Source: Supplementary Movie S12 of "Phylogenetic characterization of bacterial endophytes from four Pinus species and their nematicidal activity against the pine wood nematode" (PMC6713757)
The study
The authors isolate bacterial endophytes from needles, stems and roots of four Pinus species in Korea, make ethyl acetate crude extracts from cultures, and test these in vitro on eggs, L3/L4 juveniles and adults of the pine wood nematode, Bursaphelenchus xylophilus, which causes pine wilt disease.

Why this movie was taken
It is the solvent control (control 2) of the adult-stage test. Nematodes grown on the fungus Botrytis cinerea for 9 d were placed in water in 96-well plates and given 3% DMSO in 100% methanol, the liquid used to dissolve the extracts, without any extract. Other wells got water, the nematicide abamectin or bacterial extracts. The movie shows the state after 24 h. Single greyscale microscope view; no stain or fluorescent marker is mentioned. Adults average 773 µm long; smaller worms are also in view and the paper does not say what they are. Printed clock 00:00 to 00:06 s, 7 frames, about 1 s apart. Scale bar 100 µm.

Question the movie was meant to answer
What is the condition of adult nematodes, in posture and movement, after 24 h in the solvent alone?

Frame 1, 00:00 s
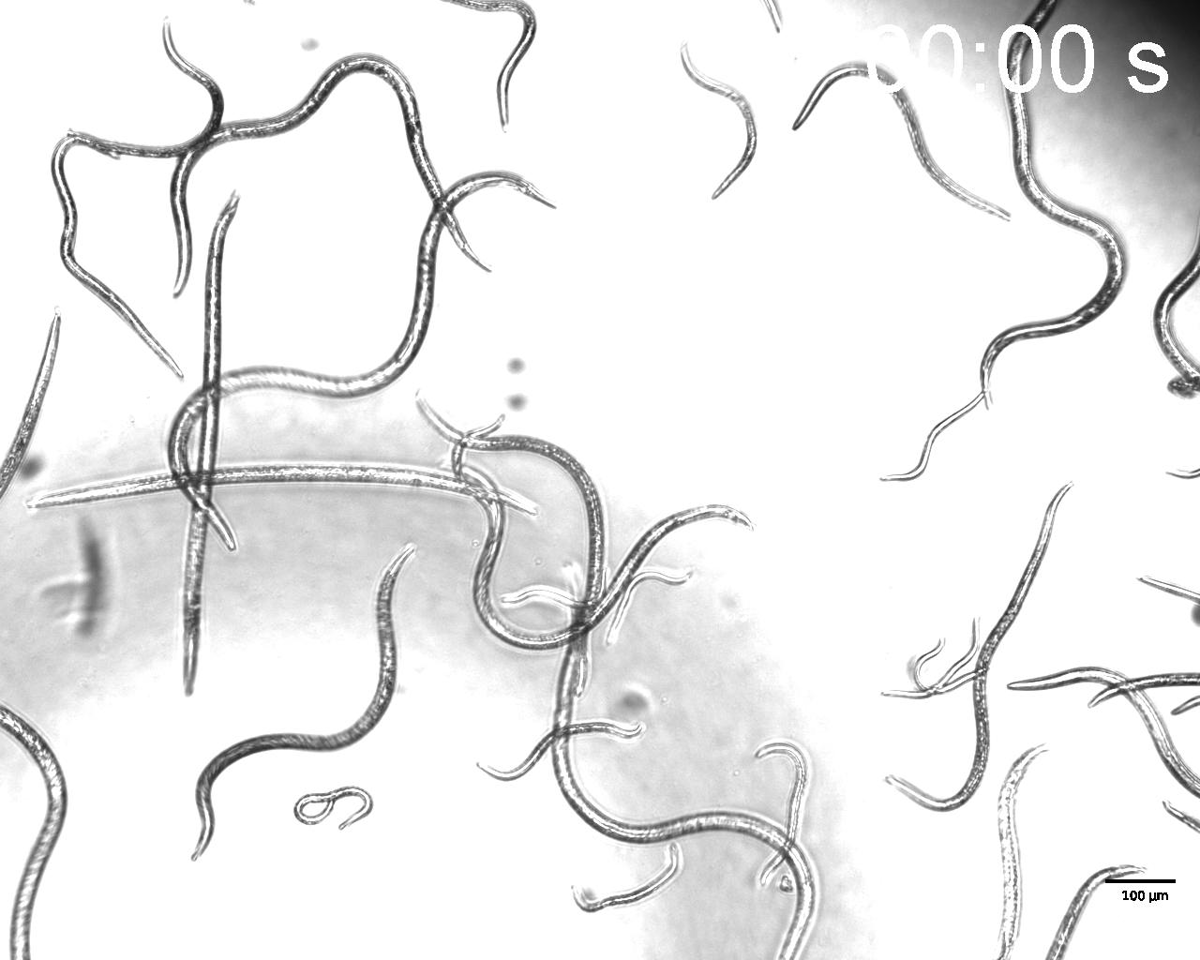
Pine wood nematodes swim with a simple machine: body-wall muscle in dorsal and ventral bands, pulling against a pressurised body cavity inside an elastic cuticle. In well-studied nematodes such as *C. elegans*, excitatory cholinergic motor neurons contract one side while inhibitory GABA neurons relax the other, and the alternating bends travel along the body as a wave. Posture therefore carries information about nerve and muscle. Nematicides such as abamectin are known to open glutamate-gated chloride channels, silencing excitable cells and causing paralysis. This control asks whether 24 h in the DMSO-methanol carrier disturbs the system by itself, so that effects of extracts can be attributed to bacterial compounds.

Most long worms hold smooth S-shaped or deeper bends, with tapered ends, continuous outlines and granular contents, probably largely intestinal lipid stores. These shapes fit muscles contracting on alternate sides, as in live swimmers. At least two long worms, crossing at left, are nearly straight, and one near the scale bar looks pale and coarsely granular; they could be inactive or dying, though a straight body can also be momentary. Many slender small worms, perhaps juveniles hatched in culture or in the well, are also bent, one into a loop. Curvature alone does not prove life; the following seconds must show whether the bends move.

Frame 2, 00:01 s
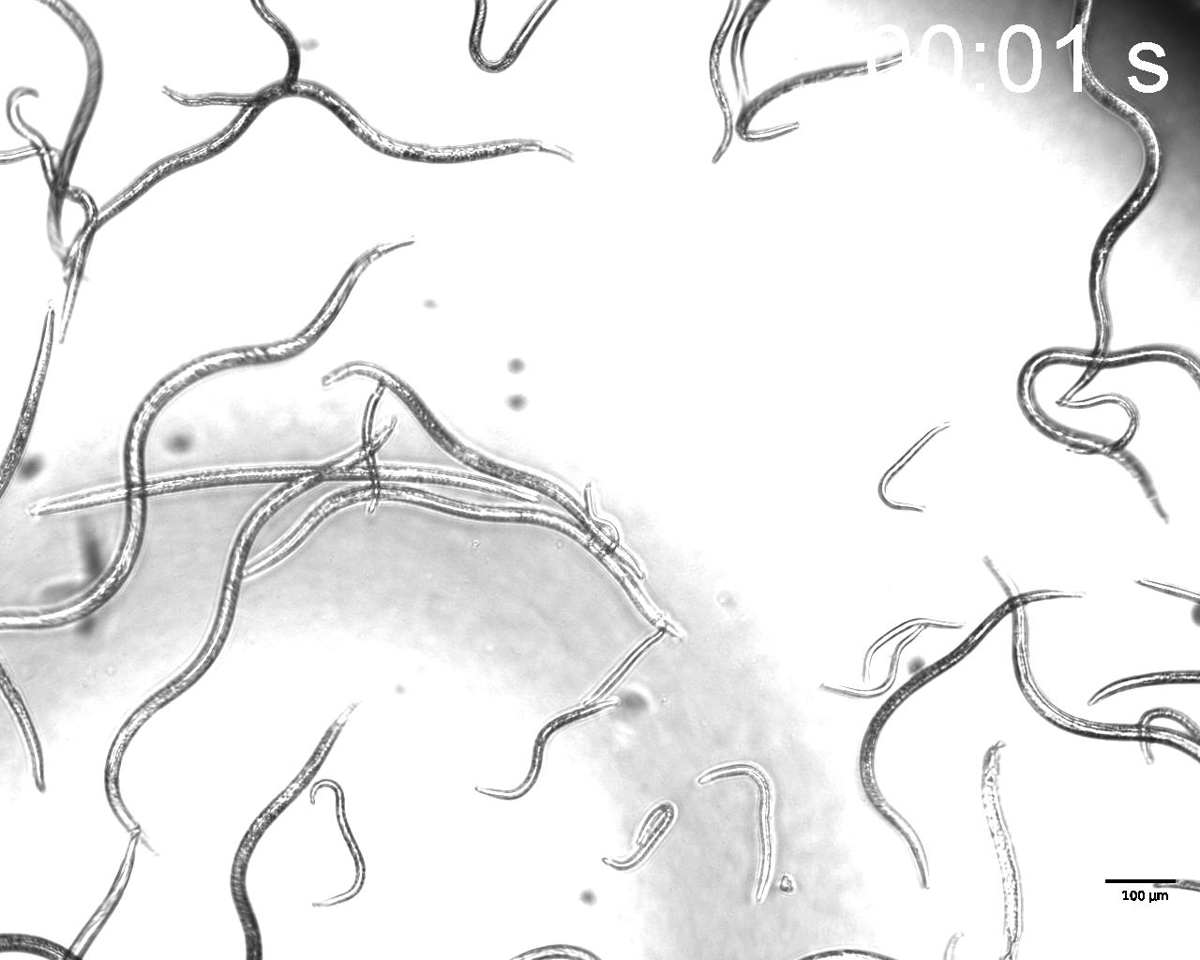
Neuromuscular drive is clearly intact in most of these worms after 24 h in solvent: within one second nearly every bent adult has taken a new shape and position, which needs muscle on opposite sides to contract and relax in turn. The small worms are active too; the one coiled in a loop has opened into an S, while another has folded back on itself. Drifting liquid cannot explain this, because a nearly straight long worm lies almost exactly where it was while others cross it.

That worm has kept its shallow arch, tilting by only about 2°. One cut off by the left edge and one with a curved tip at the right edge also hold their shapes, so all three are quiescent, paralysed or dead; one second cannot separate these. The pale granular worm has straightened its upper end, moving the tip about 60 µm with no neighbour visibly touching it, so weak muscle activity is likelier than a push. The second straight worm I flagged is no longer there in that posture, so its straightness was probably momentary. Pine wood nematodes in water are reported to make about 26 wide head swings in 30 s (PMC9194688), close to one per second, so this sampling would miss the waves themselves.

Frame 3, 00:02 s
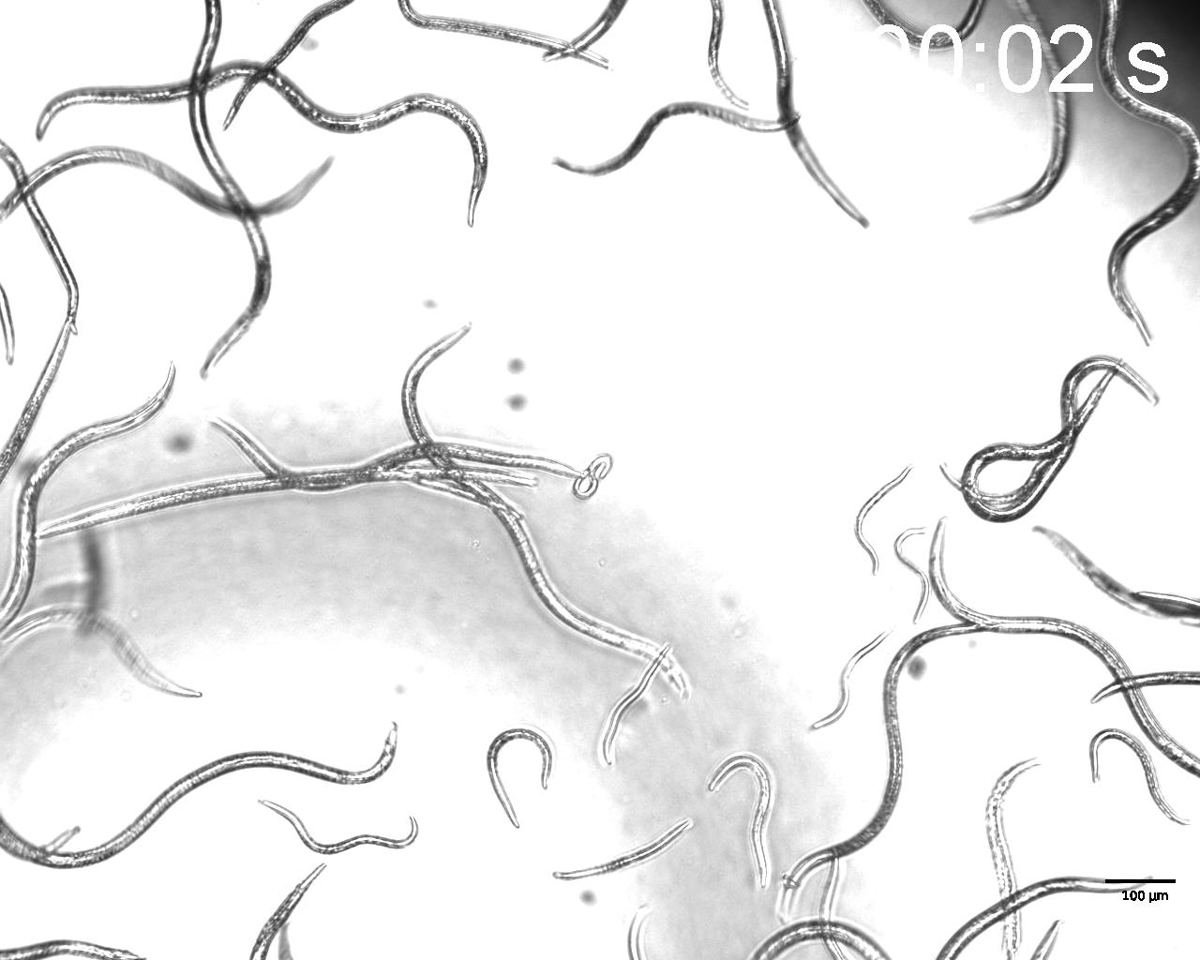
The solvent-treated worms keep driving strong body bends: almost every adult has again changed shape and place, so the activity is sustained rather than a single twitch. Several adults hold alternating bends along the body, as expected if contraction passes between opposite muscle bands, and one near the right margin has knotted into a double loop around a slender small worm. Small worms also flex, including one coiled into a tight figure of eight.

The pale granular worm has bent its upper end sideways again, back to much the posture it held at the start, with no neighbour visibly touching that end; an adult does cross its lower body. Bending out and back favours weak, local muscle activity and makes death less likely, though an unseen push between frames remains possible.

The straight worm has tilted to about 6° but kept its shape. A swimmer now lies along it, so it was probably pushed; it shows no bending of its own. The left-edge worm has leaned inward without bending, with another worm meeting its tip, so it too was probably displaced.

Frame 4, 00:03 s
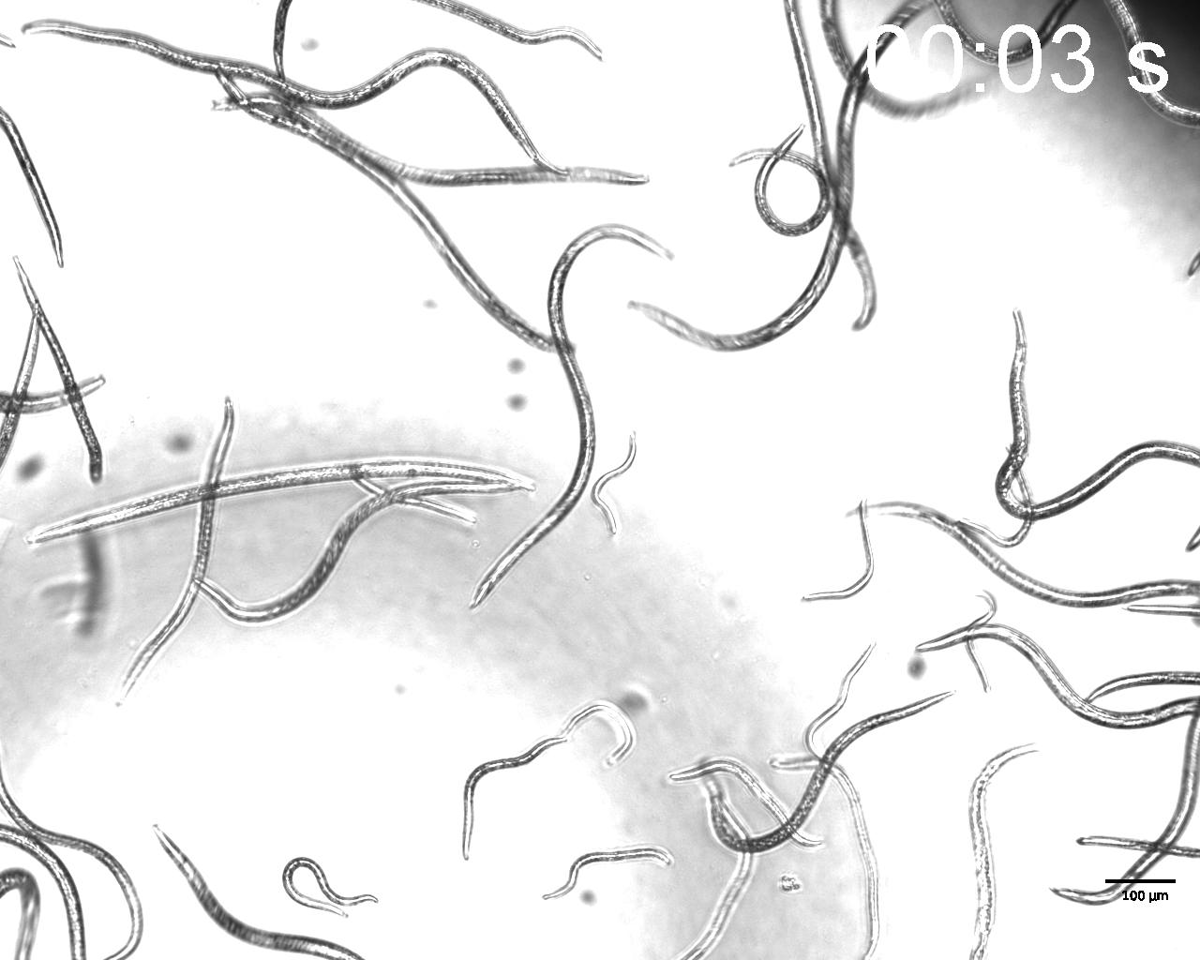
The solvent-treated worms can bend deeply as well as undulate, and the bends are reversible. The adult that was knotted near the right margin now appears as one sharp bend between two open stretches, evidence that the knot was not a fixed contracture. Near the top a shorter worm, about 430 µm long and so probably a juvenile, has closed its mid-body into a ring about 100 µm across, so muscle along one side is probably shortened over a long stretch while the other side yields. In *C. elegans* such deep bends often serve to turn, though one still frame cannot show that here. The small worms keep pace: the figure of eight has apparently opened into an S, and another has coiled.

The pale granular worm has shifted sideways by roughly 40 µm with its upper end still bent, and its lower body now curves back much as it did at the start. The adult that crossed it may have displaced it, so this says little about its own activity.

The straight worm has barely moved although different worms now cross it. Its lack of response to repeated contact makes simple rest less likely and favours paralysis or death. The left-edge worm has swung back without bending, as a passive body would.

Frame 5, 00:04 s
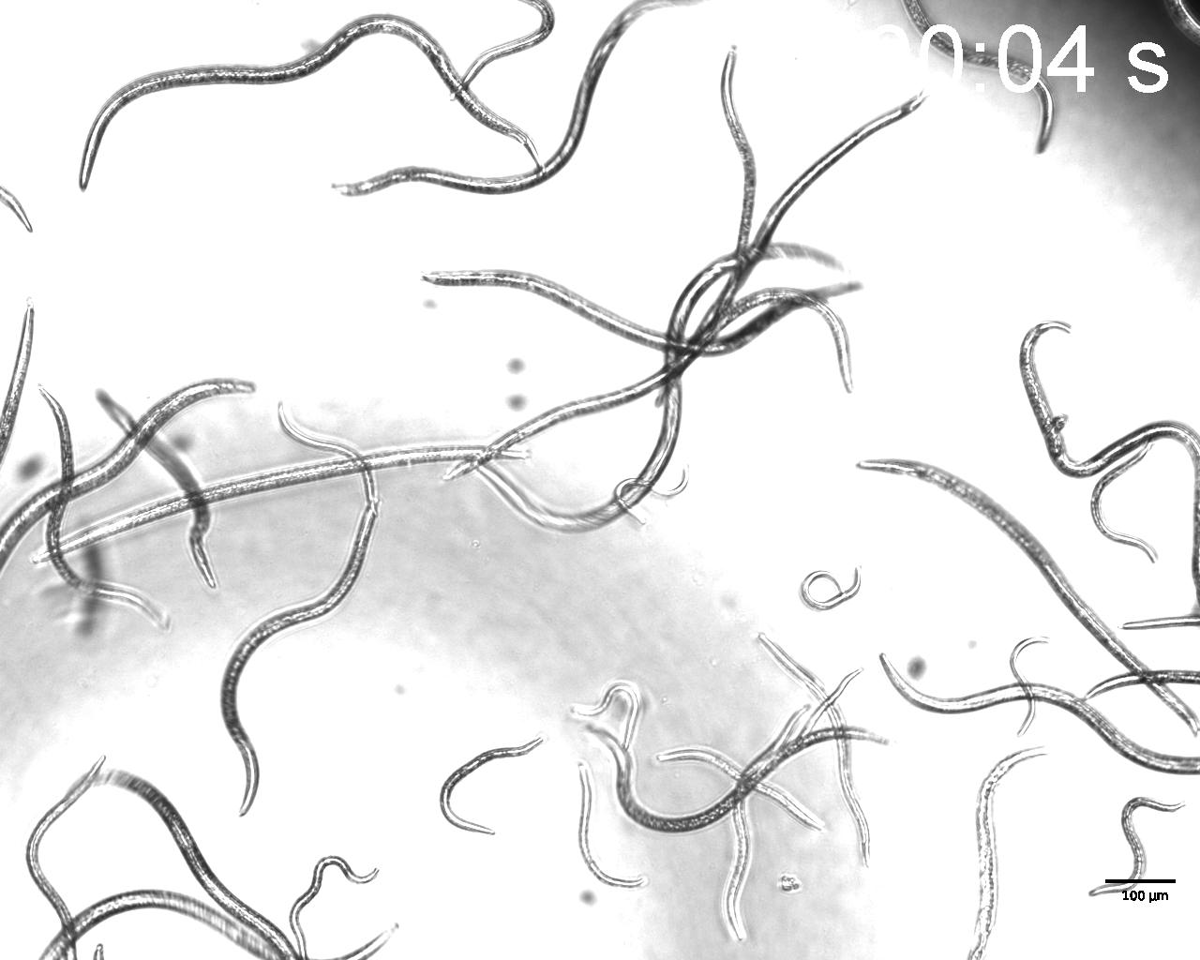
The solvent-treated adults continue to bend and relax freely, even when crowded. The ring at the top has gone, and several adults now cross in a loose knot where a single arched adult lay a second ago. Their bodies still curve independently, so this looks like chance contact between swimmers; nothing here shows attraction or mating. Small worms also keep reshaping, with two newly coiled.

The bent adult near the right margin has curled its previously straight end into a hook. A granular projection about 25 µm across sits about 200 µm from that tip; smaller spikes marked the same place a second ago, so it moves with the body. In *B. xylophilus* females the vulva, with its flap, lies about three-quarters of the way back, so the site would fit a female bending her tail. The mass is about as wide as the body, however, too bulky for a flap alone, so debris or material stuck there is likely and the sex stays uncertain.

The straight worm has tilted further, to about 12°, among moving neighbours, again favouring paralysis or death. The pale granular worm has scarcely changed, so any activity is weak or intermittent. The left-edge worm lies close to its first position, as straight as before, and the right-edge worm still holds its curved tip.

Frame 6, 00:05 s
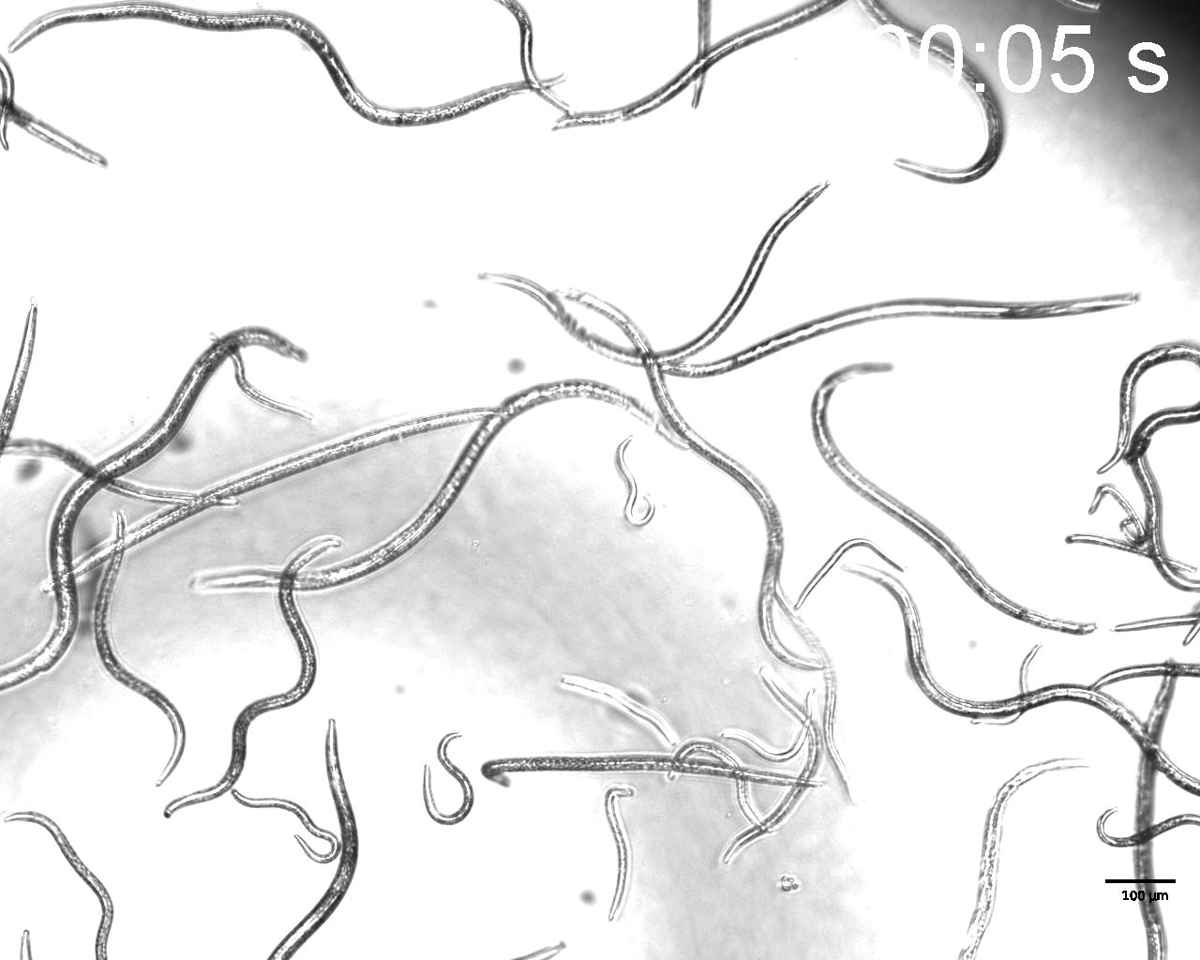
The solvent-treated adults can disengage from contact as readily as they enter it. The loose knot has largely opened within a second, with two bodies now reaching out in long, shallow curves, which supports chance crossing by active swimmers. Just below, what is probably the adult that held a gentle arc has hooked one end. In the lower centre a nearly straight worm has replaced a U-shaped one; both are about 550 µm long, so they are probably the same animal, a small adult or late juvenile, whose deep bend relaxed within a second. Its sharply curled tip could be a male tail, which is strongly curved in *B. xylophilus*, but a passing bend would look similar.

The pale granular worm has extended its upper end further sideways, by about 65 µm and with no visible contact, strengthening the case for weak, local muscle activity. The long straight worm has pivoted by about 9° around an almost unmoved centre without bending, again beside a swimmer, so passive displacement remains likely. The left-edge worm has stayed in place with the same shape for another second, so it is at least quiescent and may be paralysed or dead.

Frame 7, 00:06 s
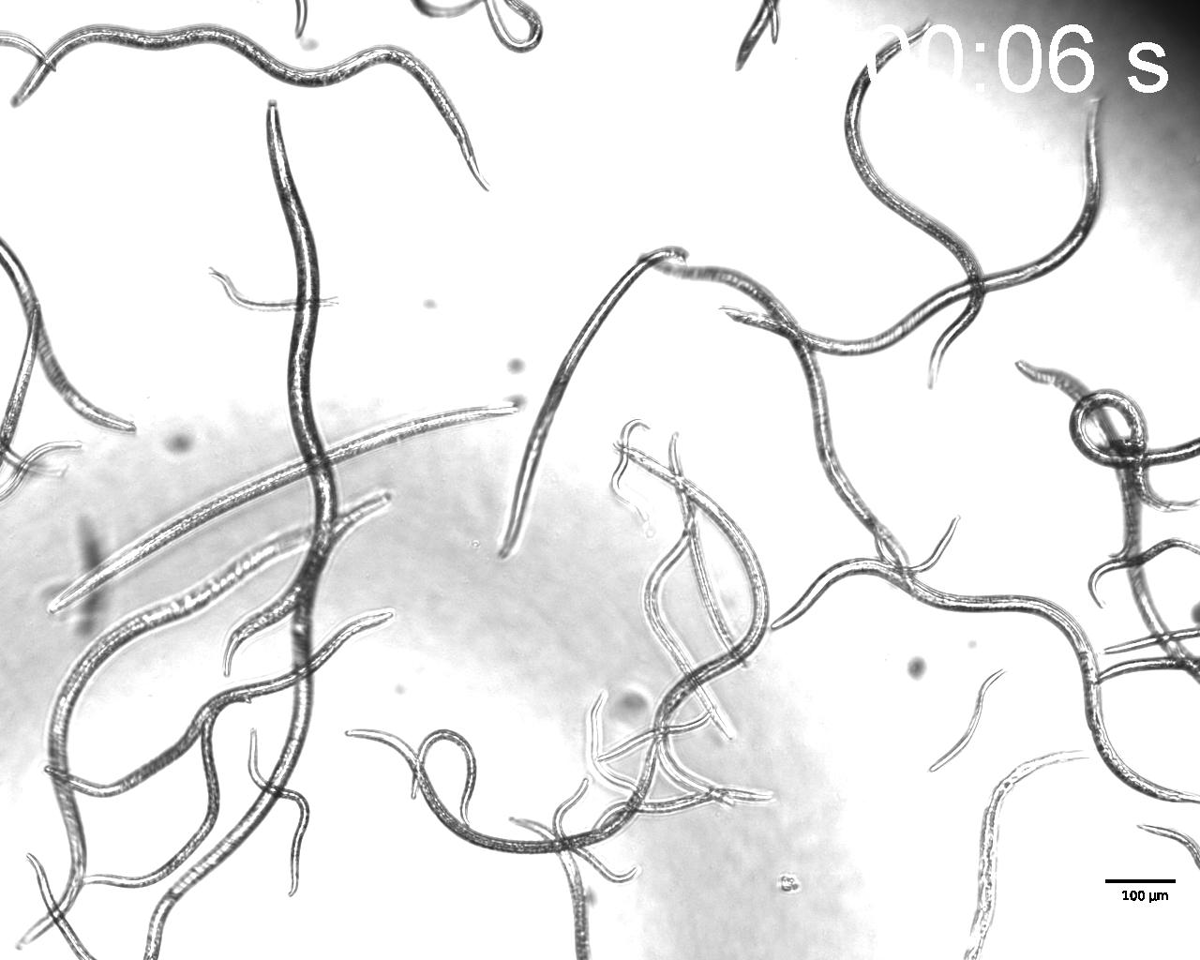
The solvent-treated adults still combine undulation with tight coiling at the end of the clip. One at the right margin has closed into a ring about 100 µm across while its two ends run off in open curves, which suggests that muscle can shorten strongly in one region while other regions bend differently. A dark clump lies where its body crosses itself, so it is probably the adult that carried the projection, though bodies overlap here. In the lower centre a small worm has curled into an open loop over an adult that holds one broad curve. The upper-left adult, if the same animal, has replaced long bends with more closely spaced ones, and other small worms have again changed shape and place.

The long straight worm has tilted slightly under new swimmers; over six seconds it has pivoted about 24° around a nearly fixed centre with the same shallow arch, so it is probably paralysed or dead. The pale granular worm is essentially unchanged, leaving its activity weak at best. The worms at the left and right edges have kept their visible shapes throughout, so they are inactive, though only part of each is in view.

After 24 h, then, the carrier has not abolished movement in most adults. The paper's water control also contains several long worms holding a fixed shape, so the still ones here need not reflect solvent harm; subtle slowing remains untested.

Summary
Pine wood nematodes swim by contracting body-wall muscle on one side while the opposite side yields, with the pressurised body and elastic cuticle providing the skeleton. After 24 h in the solvent, most adults were still doing this. They held S-shaped bends at 00:00 s and had nearly all changed shape and place by 00:01 s. They kept undulating, coiling and uncoiling to the end: an adult knotted at 00:02 s was open again at 00:03 s, a shorter worm, probably a juvenile, formed a passing ring at 00:03 s, and an adult formed one at 00:06 s. Worms crossed and separated freely, and the small worms stayed active throughout. Sampling about once per second shows that bends change, but it cannot resolve the travelling wave or its frequency, and most swimmers cannot be followed individually.

A few worms differed. One adult, about 730 µm long and nearly straight, pivoted about 24° around an almost fixed centre without changing shape, so it is probably paralysed or dead. One worm at the left edge and one at the right edge also kept their visible shapes for all six seconds. A pale granular worm straightened its upper end by 00:01 s, bent it again by 00:02 s and extended it at 00:05 s, probably by weak muscle activity.

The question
After 24 h in the solvent alone, most adults in view are flexible and actively swimming, with curved and rapidly changing postures; a small minority are straight or nearly still. The movie answers this clearly for gross posture and movement: 00:00 to 00:01 s shows the first large change, 00:02 to 00:05 s shows that activity persists, and 00:06 s shows coiling and undulation still present. This fits the caption, which reports 98% of adults alive. The paper's water movie looks much the same, with similar change from frame to frame, coiling worms and at least three long worms holding a fixed shape; in its abamectin movie almost every worm stays fixed. The few still worms therefore cannot be blamed on the solvent from this movie. One field over six seconds gives no mortality rate, beat frequency or earlier baseline, and swimmers may re-enter the view, so slowing remains untested.

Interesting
1. Non-swimming worms may be in two states. The straight adult and the two edge worms are displaced without bending, whereas the pale granular worm changes shape locally. This could separate paralysis or death from declining health, with depleted or altered lipid stores. I am moderately sure of the movement difference, but unsure of the cause. Gentle touch, transfer to water, and viability and lipid stains would test it.

2. Many vigorous small worms share the field at every time. They are probably juveniles, perhaps hatched in the well, which would mean that eggs developed in solvent; the paper's egg test in this solvent reports 95% hatching in 24 h, but carry-over from culture is equally possible, and similar small worms swim in the water control. Confidence in their activity is high, in their origin low. Washed, size-sorted adults and egg and juvenile counts at 0 and 24 h would decide.

3. Worms of different sizes form tight coils that disappear within about a second (00:02 to 00:04 s). Coiled and wavy postures are described as normal for living *B. xylophilus* (PMC12470252), and coils also appear in the water control, so solvent irritation is not needed to explain them; turning or contact responses are likelier. I am confident they are reversible, but not of their purpose. High-speed tracking at different densities, in water and solvent, would help.

